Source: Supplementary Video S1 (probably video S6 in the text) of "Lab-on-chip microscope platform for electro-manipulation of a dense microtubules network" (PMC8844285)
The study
The authors built a chip, mounted on a TIRF microscope, that delivers microsecond high-voltage electric pulses across a 60 µm serpentine gap between two gold electrodes, and use it to test how pulses act directly on microtubules outside cells.

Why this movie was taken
It is probably one of two extra recordings made without methyl cellulose, a crowding agent present in the main experiments. No cells are present: a dense layer of GMPCPP-stabilised microtubules, made from pig brain tubulin, is attached to the coverslip by anti-β-tubulin antibodies. Red is HiLyte 640-labelled tubulin. Single panel, TIRF at the coverslip; the electrodes are on the opposite glass, 50 µm away, and are not labelled. Main experiments used 100 pulses of 5 µs at 10 Hz; the voltage and pulse start in this file are not stated. Frames in the study were taken at 2.47 per second at 22 °C; no clock or scale bar is printed.

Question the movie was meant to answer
What, if anything, happens to antibody-bound microtubules during electric pulses when no crowding agent is present?

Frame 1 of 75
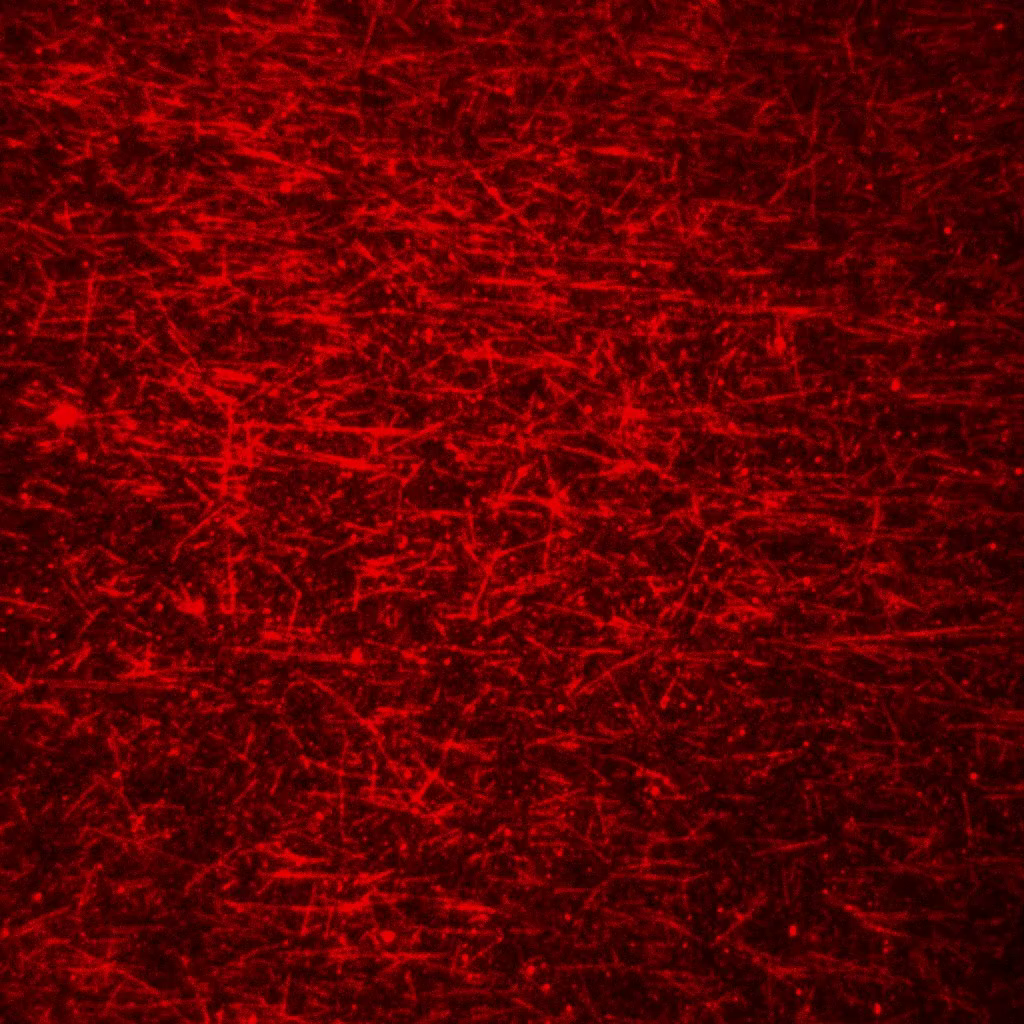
Microtubules, stripped of any cell, lie here as a dense mat held to glass by antibodies against β-tubulin. Each is a hollow tube of αβ-tubulin dimers, joined end to end in protofilaments and side by side by weaker lateral contacts. In cells, GTP-tubulin adds at the ends and its later hydrolysis strains the lattice, priming it to collapse; GMPCPP hydrolyses very slowly, so these polymers should neither shrink quickly nor, without added free tubulin, regrow. Any rapid loss would therefore need another cause.

Tubulin carries strong negative charge, about a third of it on its C-terminal tails, and a large dipole (PMC6642143), so a pulsed field could pull on dimers, weaken their contacts or strain the antibody tethers. Without methyl cellulose, nothing crowds loose segments down onto the glass, so freed pieces could diffuse out of the thin TIRF layer.

For now the lattices look intact: HiLyte 640-tubulin traces continuous filaments, many crossing or bundled, with short pieces and bright clumps that are probably aggregates. Many share one axis, most likely set by flow as they were loaded, though one frame cannot exclude a field effect. A few sharply angled paths could be bent microtubules pinned by antibodies, or two meeting ends. Whether pulsing has begun cannot be told.

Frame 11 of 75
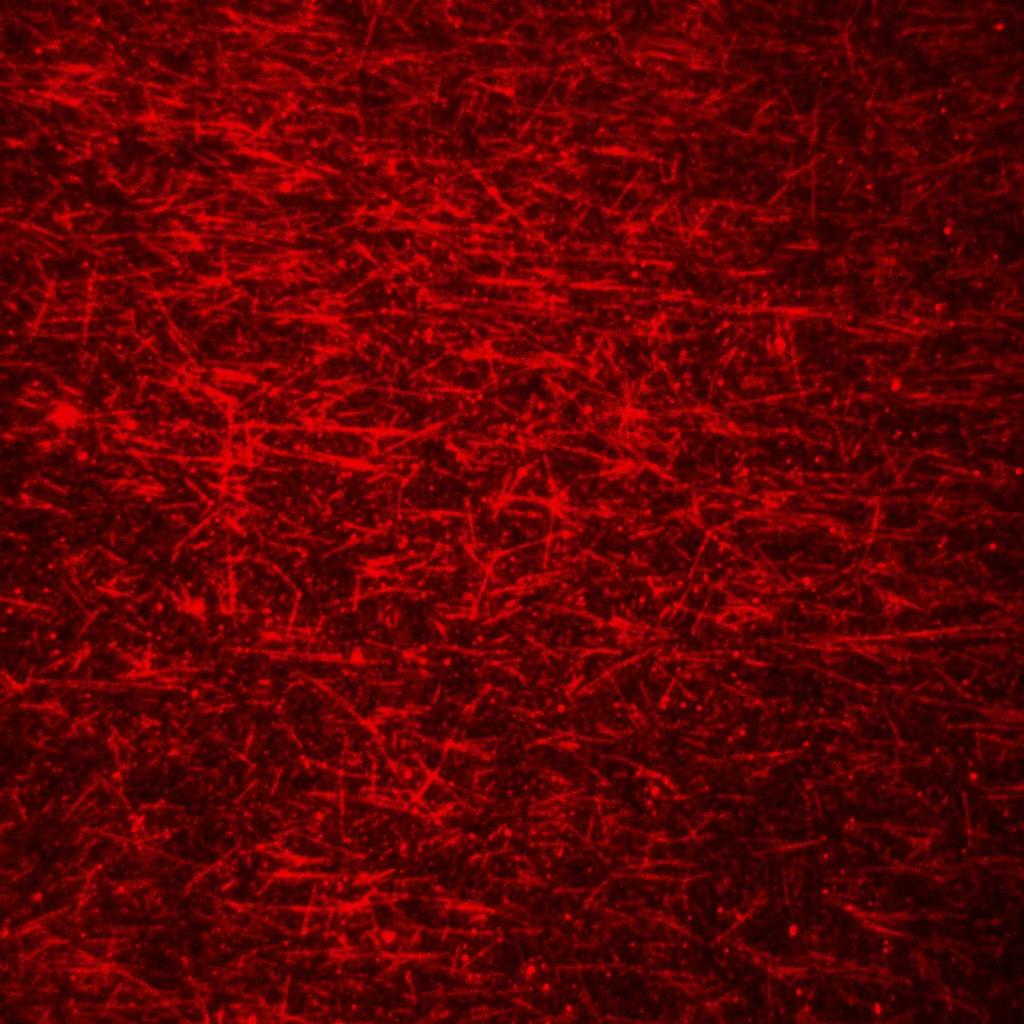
The microtubules hold still: over about 4 s, if the stated frame rate applies, the lattices neither shorten, break nor leave the glass in any way I can resolve. The same filaments, crossings and sharply angled paths persist, which fits GMPCPP lattices losing dimers very slowly and antibodies gripping β-tubulin at many points along each tube. A filament held by only one or two tethers should swivel or wave its free ends in thermal motion, more so with no methyl cellulose pressing it down. The lack of such motion suggests that most are bound along much of their length.

The shared axis does not sharpen and no filament rotates toward it, so alignment was probably fixed during loading, though an earlier field effect is not excluded. Either pulsing has not begun, or any pulses so far are too weak or too few to do visible damage. Loss of scattered single dimers would escape detection here. This stretch is a useful baseline for judging later loss.

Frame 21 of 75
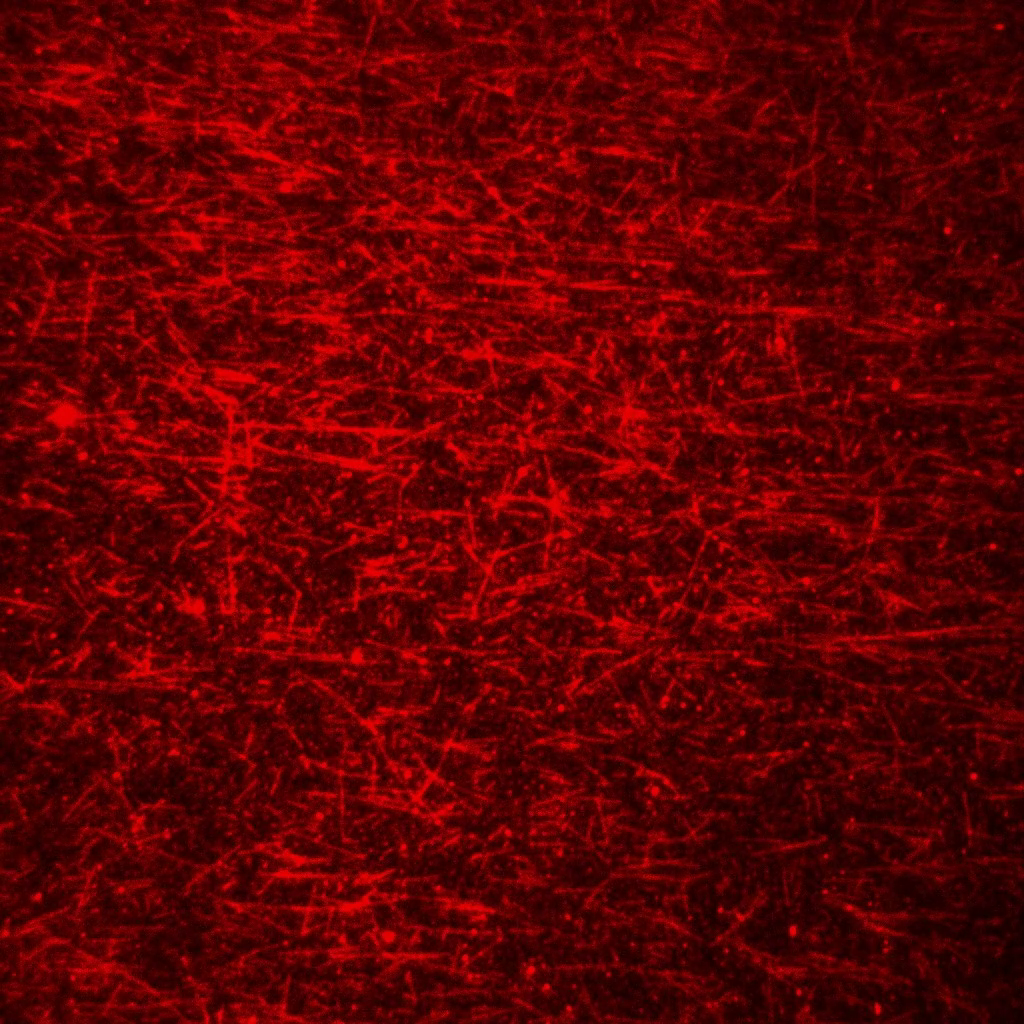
The microtubules again neither shorten, break nor leave the glass visibly over another 4 s or so, so the baseline now runs to about 8 s at the stated frame rate. The same crossings, angled paths and short fragments keep their places. The HiLyte 640-tubulin signal along the filaments stays level to within about 1%, so bleaching is negligible at this exposure and few dimers can have been lost.

At the main experiments' 10 Hz, this interval would hold about 40 pulses. If pulsing is already under way, these lattices and their antibody tethers are withstanding it so far. They may simply not have been pulsed yet, and the still mat cannot tell these apart. Even the short fragments, which have room for fewer tethers, stay put, so probably several antibodies hold each one.

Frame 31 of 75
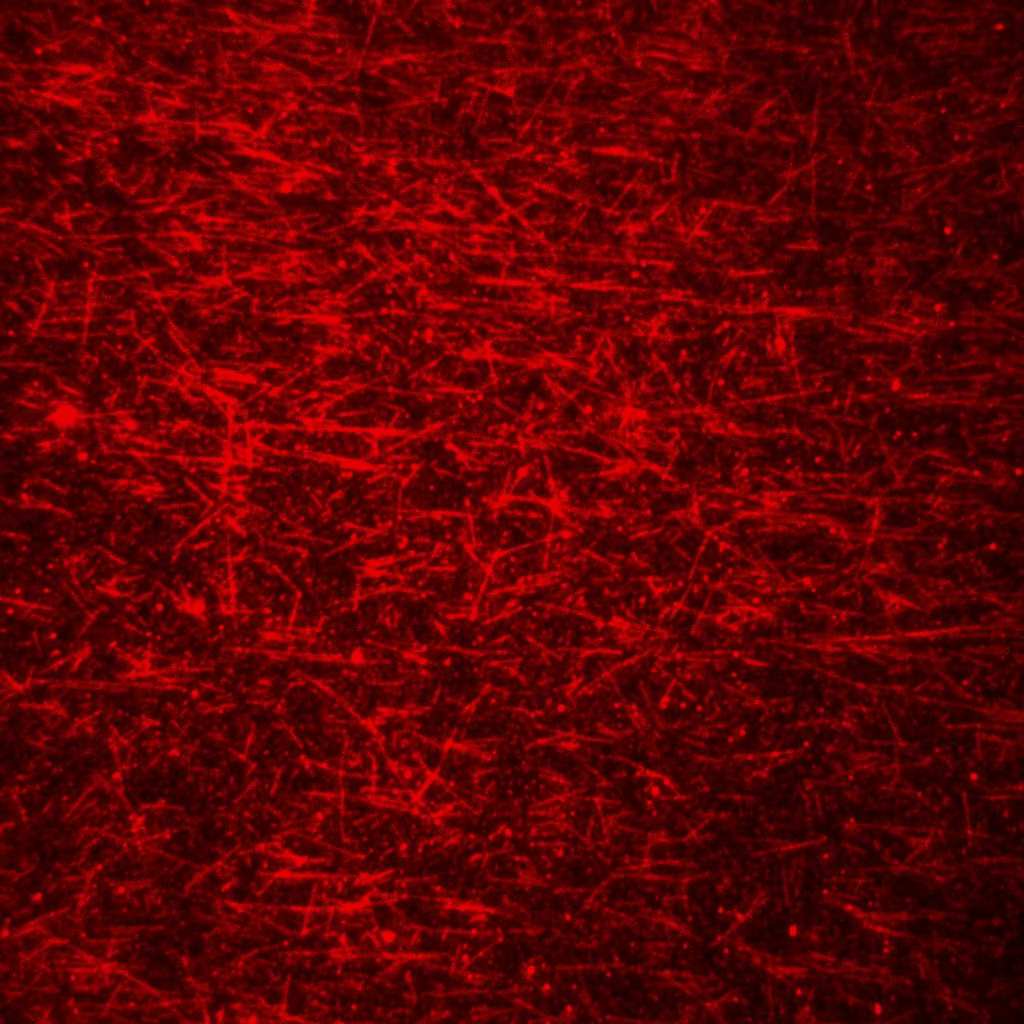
The microtubules still hold together and stay bound over a third interval of about 4 s, taking the quiet stretch to roughly 12 s at the stated frame rate. Filaments, crossings and short fragments keep their positions and lengths, with no gaps opening along the lattices and no ends retreating. The HiLyte 640-tubulin signal along the filaments has not measurably faded, so a later drop could not easily be put down to bleaching.

The elapsed time now adds one constraint. A train of 100 pulses at 10 Hz lasts about 10 s, so if such a train had begun with the movie, it would already be over without visible damage. More probably, this is still recording before the pulses, or the voltage is low; a delayed response also remains possible. Stability so far shows that these lattices and tethers last without methyl cellulose, but says nothing yet about whether they withstand the field.

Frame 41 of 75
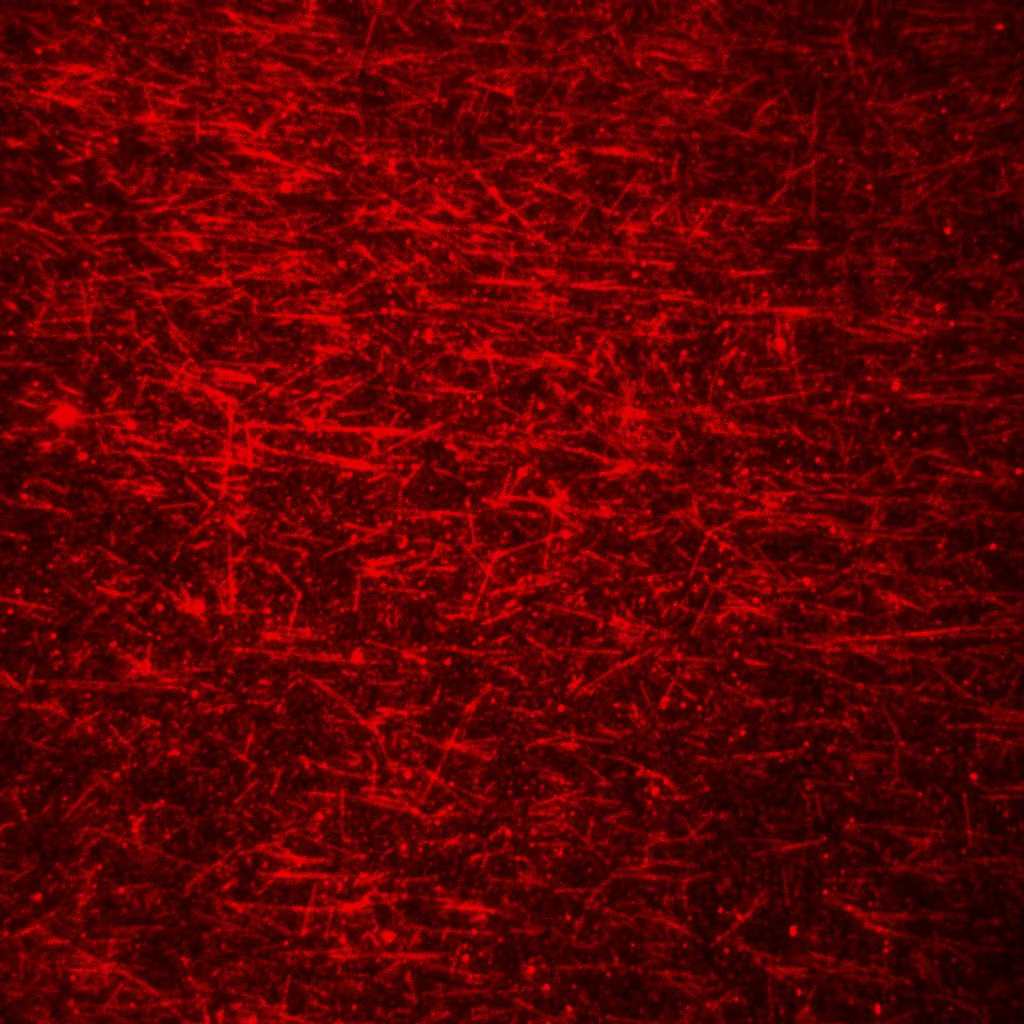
The mat has begun to lose microtubules, and abruptly: lattices that held until about 15.8 s are damaged or missing one frame later, at about 16.2 s, at the stated frame rate. A thin, curved filament near the edge of the field has mostly disappeared, one bright crossing has lost much of its length, and several other filaments running off the shared axis are missing or fainter. Their neighbours and the bright aggregates stay sharp and in place, which argues against bleaching or defocus.

GMPCPP lattices of pig brain tubulin lost only about 2.5 nm per second in other work (PMC3921467), far too slow for this, so a sudden disturbance, probably the first pulses, has either broken lattices or torn antibody tethers. Without methyl cellulose, freed pieces could leave the TIRF layer quickly, so breakage and detachment look alike here. Pulse-driven flow could also pull off weakly held filaments. The earlier quiet stretch now looks like a pre-pulse baseline. Many microtubules, especially along the shared axis, survive, but whether orientation protects them is unclear.

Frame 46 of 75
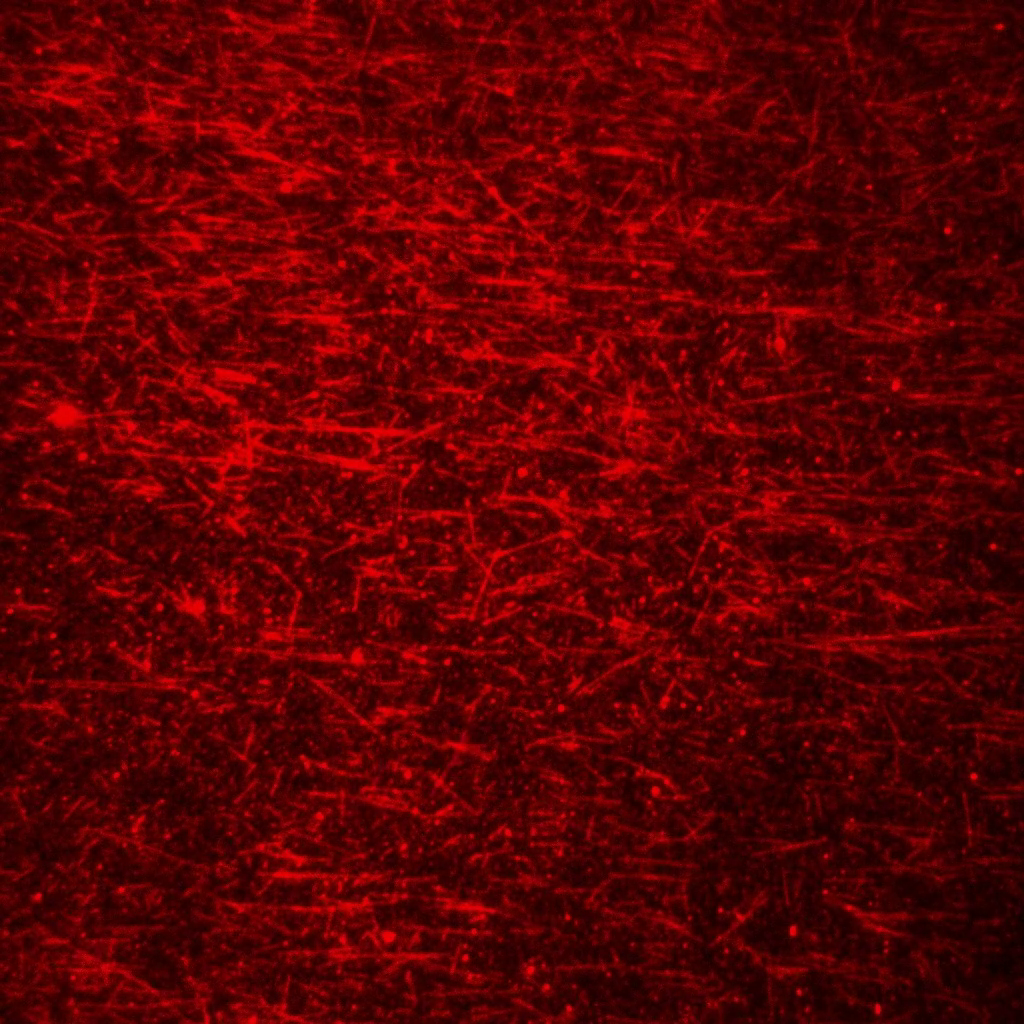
The microtubules go on being lost over these roughly 2 s, though the loss per frame falls by more than half, as if the most weakly held go first. A bright line lying across the shared axis loses most of its lower part within one frame, about 0.4 s, and much of its upper stretch over the next few. The two parts were separated by a gap before, so they are probably microtubules lined up end to end that leave in turn, rather than one lattice snapping. Near the edge of the field, a slanted filament tilts by about 10° without shortening, as expected if some antibody tethers give way while the lattice stays whole.

Continuing loss fits repeated pulses better than a single shock; at 10 Hz, about 20 would fall in this interval. Several other filaments crossing the shared axis shorten or vanish, while most along it persist, strengthening the hint that orientation matters. If the field runs across that axis, it would pull lengthwise on the vulnerable ones, but its direction is unmarked, and a sharply angled filament nearby survives. Tether number or flow could also decide which are lost.

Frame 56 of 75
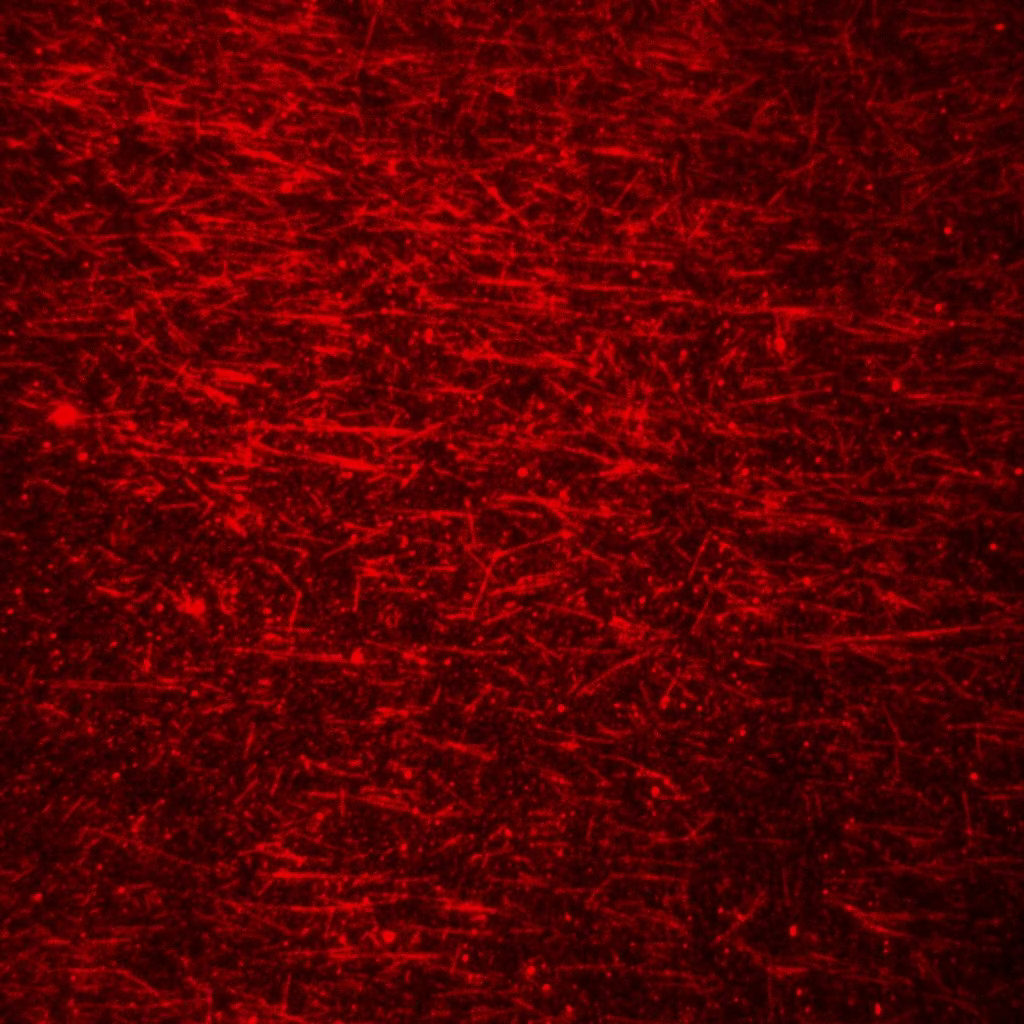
The microtubules keep leaving the glass selectively over about 4 s, more slowly than at the start, and the clearest losses show tethers failing. Near the edge of the field, the filament that had begun to tilt swings back through its first angle and over to the other side, fades and is gone from its place within about 3 s. Swivelling like this needs a lattice stiff enough to swing while only a few antibody bonds still hold it. In a sparser companion recording from the same study, many single microtubules likewise swing or dim along their whole length before leaving. A diagonal filament disappears within about 0.8 s, too fast for a GMPCPP lattice to shed dimers from its ends. At the bright crossing, an upright filament tilts and partly rights itself, so it too is probably held by few tethers; breakage may add to the loss but is not clearly seen.

Most filaments along the shared axis persist, but so do several sharply bent ones across it. Orientation alone therefore does not decide survival; tether number probably matters too. If a 10 Hz, 100-pulse train began near 16 s, it would still be running.

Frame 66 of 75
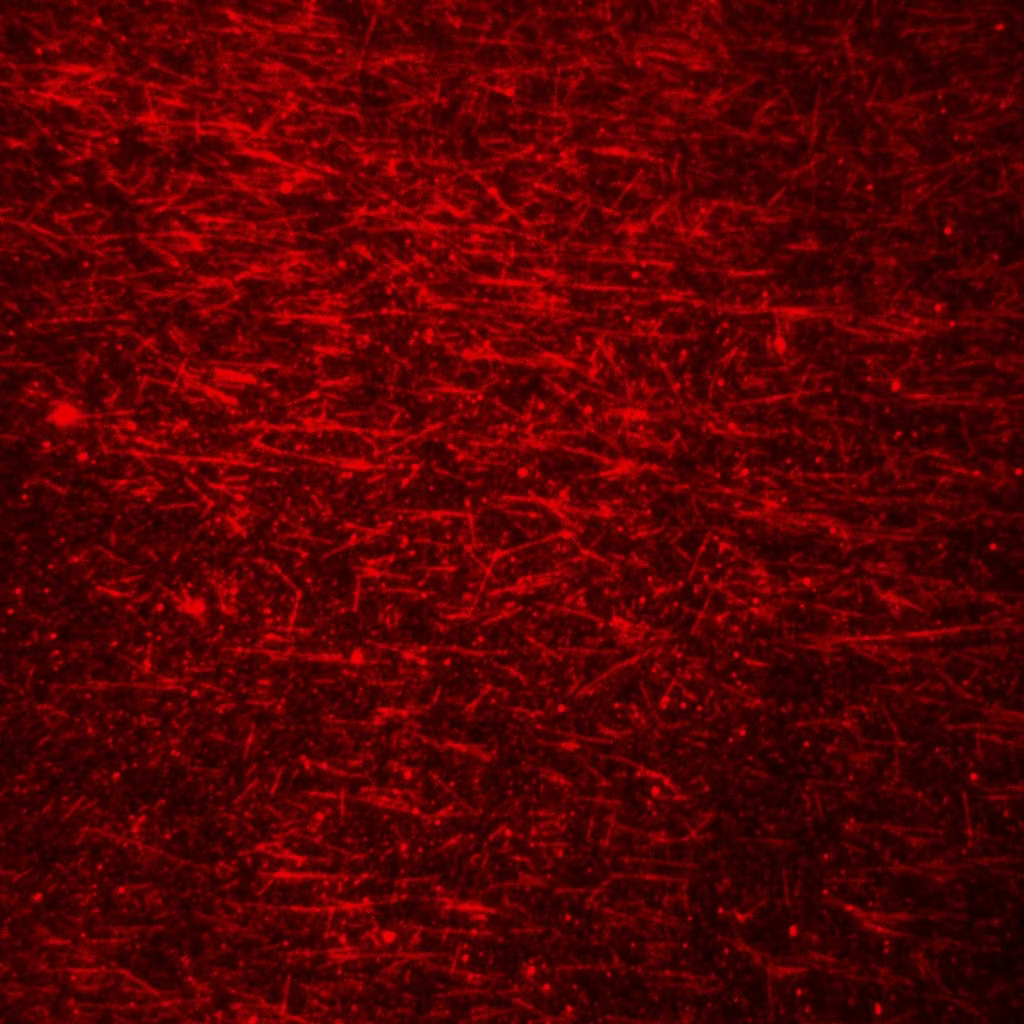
The microtubules are still being lost, but slowly now, and most of the mat holds. The clearest change comes early: where a bright clump of crossing filaments sat among long microtubules on the shared axis, the upright filament that had been tilting vanishes within one frame, about 0.4 s. It leaves a narrow hairpin whose two arms were already in place beneath it, so a whole overlying filament has probably let go rather than any microtubule bending into that shape.

Near the edge of the field, a long filament lying along the shared axis dims and disappears within about 1 s, while a parallel one beside it stays. A bright stretch elsewhere on that axis also drops in signal within a frame next to steady neighbours, so that orientation lowers the risk at best. The sharply angled filaments nearby stay put, which fits dense tethering.

If a 10 s train began near 16 s, it would be ending about now. Lost lattices do not visibly refill, as expected for GMPCPP polymers if no free tubulin was added.

